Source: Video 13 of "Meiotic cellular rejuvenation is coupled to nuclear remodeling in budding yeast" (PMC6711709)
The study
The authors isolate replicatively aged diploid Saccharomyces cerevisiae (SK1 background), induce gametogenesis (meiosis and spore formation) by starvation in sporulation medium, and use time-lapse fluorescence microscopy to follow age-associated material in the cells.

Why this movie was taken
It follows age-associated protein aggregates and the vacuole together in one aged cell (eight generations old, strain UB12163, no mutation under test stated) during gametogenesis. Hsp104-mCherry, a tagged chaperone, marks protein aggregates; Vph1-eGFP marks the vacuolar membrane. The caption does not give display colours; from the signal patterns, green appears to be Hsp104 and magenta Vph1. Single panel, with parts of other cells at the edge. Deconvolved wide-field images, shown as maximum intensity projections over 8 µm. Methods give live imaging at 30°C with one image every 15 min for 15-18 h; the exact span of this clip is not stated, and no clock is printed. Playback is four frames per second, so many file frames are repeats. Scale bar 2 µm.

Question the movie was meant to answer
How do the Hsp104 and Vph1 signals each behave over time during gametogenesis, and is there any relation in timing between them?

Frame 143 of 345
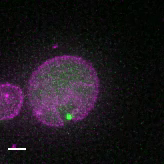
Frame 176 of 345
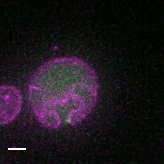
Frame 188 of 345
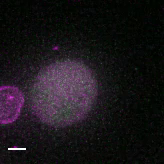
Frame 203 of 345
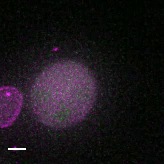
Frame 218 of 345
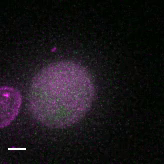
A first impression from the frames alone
Vph1-eGFP haze is dim in the first post-lysis image, then brightens, while Hsp104-mCherry stays steady. Seen: at 186 the rim is gone and the Vph1 haze is weak, so the cell looks dominated by the Hsp104 channel. At 188-203 the Vph1 haze is clearly stronger, whereas the neighbour's Vph1 shows no matching dip. Known: eGFP is quenched by mild acid and mCherry is much less acid-sensitive; the vacuole lumen is acidic. Inference: the two tags may have recorded a brief acid pulse in the mother's cytoplasm as the lumen emptied, followed by partial neutralisation. This would be an unplanned pH readout of lysis. Alternatives are gradual freeing of eGFP from membrane, or redistribution in depth, which changes a maximum projection without changing the total.

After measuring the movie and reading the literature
GFP dims briefly when the vacuole bursts
In one ageing yeast cell that bursts its vacuole while making spores, the GFP tag on the vacuole membrane is about a quarter dimmer in the first image afterwards and partly recovers 15 minutes later while a red tag does not change; one of five other movies clearly shows the same, and the cause is untested.

First, what is missing: no movie contains a pH reporter or a summed projection, so the acid reading cannot be tested here, and the nearest substitute, Hsp104-eGFP in Video 1, came out against it.

At the end of sporulation the yeast mother cell ruptures its vacuole and digests what lies outside the spores. Video 13 shows one aged cell with Vph1-eGFP and Hsp104-mCherry. The first reader saw a weak eGFP haze just after lysis that then strengthened. That is correct. The movie has 46 distinct images. In the first one after lysis, background-subtracted eGFP falls from 90 to 66, then returns to 80 and settles near 84; mCherry changes by about 1%. The neighbour's mean Vph1 does not dip, though its median slips from 93 to 88.5 and stays low.

The dip appears clearly in 1 of 5 other movies. In Video 10, where GFP marks spore membranes, it falls from 106 to 95.5 and returns to 101.7 in the image where the aggregate vanishes, with mCherry level. Video 11, same strain, shows a trace. Hsp104-eGFP in Video 1, TetR-GFP in Video 2 and Nup170-GFP in Video 12 show no dip and rebound. So 2 of 6 cells show it, both with membrane-bound GFP.

Two explanations remain close. Tagged protein may still sit on membrane fragments and be freed over 15 minutes. The dip image looks like a partial mix of the before and after patterns, loses most at the top and least at the bottom, and in Video 10 is darkest where GFP was already low. I put this at 45%. Alternatively, spilled acid quenches GFP, which is more acid-sensitive than mCherry (established knowledge). In favour, 99.9% of pixels lie below the later even haze, which spreading alone should not give. But the cell is about as thick as the imaged stack, the loss is patchy, and soluble GFP in Video 1 barely moves. I put this at 35%. Reported alkalinisation of old vacuoles (PMC12074022, abstract only) also weakens it.

A second possible pH signal, late brightening between the spores, was rejected: in Videos 10 and 11 both colours rise about equally.

The paper prints the dim time-zero image (Fig 7C) but skips the next one and does not discuss brightness in the passages read. The nearest papers opened on programmed vacuole rupture (PMC6993124, PMC10890087) mention no pH in the passages read. What is left as new is a small, real, one-image GFP undershoot of untested cause. The deciding test is a ratiometric cytosolic pH reporter, with summed stacks of many lysing cells and V-ATPase inhibition.

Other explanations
1. Acid quench as the lumen mixes in, then partial pH recovery (first reader's idea): about 35%. For: GFP dims and mCherry does not in 2 cells; nearly all pixels are low; Vph1-mCherry in Video 12 has no clear dip (mean 59.2 -> 58.1 -> 58.6; spore vacuoles dominate it and lysis was not scored to the image). Against: the loss is patchy though pH should even out fast; Hsp104-eGFP in Video 1, the best swap test, goes only 32.1 -> 31.3 -> 31.8 and then rises over about 90 min; TetR-GFP and Nup170-GFP show none; Video 11, same strain as Video 10, shows only a trace; vacuoles of old yeast are reported partly alkalinised (PMC12074022, abstract). Needed and not possible here: a ratiometric cytosolic pH reporter, sum projections, V-ATPase inhibition. 2. Lamp, focus or display fault: about 10%; mCherry and neighbours are largely steady, but the neighbour median falls slightly. 3. Autofluorescence rise or other: about 10%; GFP in Video 12 falls after lysis rather than rising.

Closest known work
Nearest opened: PMC6711709 (source), same cell and lysis timing; left as new is the one-image GFP undershoot and partial rebound. PMC6993124 (opened): programmed vacuolar rupture and mother autolysis in sporulation; no pH or tag brightness in the passages retrieved. PMC10890087 (opened): review, vacuole rupture and ascus compaction; no pH in the passages retrieved. Not opened, abstract or opening only: PMC12074022 (vacuole alkalinisation in old yeast), PMC4207750 and PMC3386919 (GFP/red reporters of vacuole or lysosome delivery), PMC3310042 (pHluorin and mCherry in yeast). Eastwood 2012 and Eastwood & Meneghini 2015 were not found in the open set and not read.

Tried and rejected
Focus, lamp or rescaling: unlikely given steady mCherry, neighbour means and neighbour texture. Linear averaging of pre- and post-lysis patterns alone: gives too high a total. Lasting acid quench until ascus collapse: the space between spores brightens late in Videos 1, 10 and 11, but in Videos 10 and 11 summed GFP rises 26% and 23% and mCherry 24% and 22%, so it is crowding or projection, with GFP saturated. A shared fault at index 24, where Videos 1, 10 and 13 all lose the aggregate: neighbours in 10 and 13 do not share the dip. Hsp104 haze as a pure cytosol control: weak, because it already fills the whole cell outline before lysis.

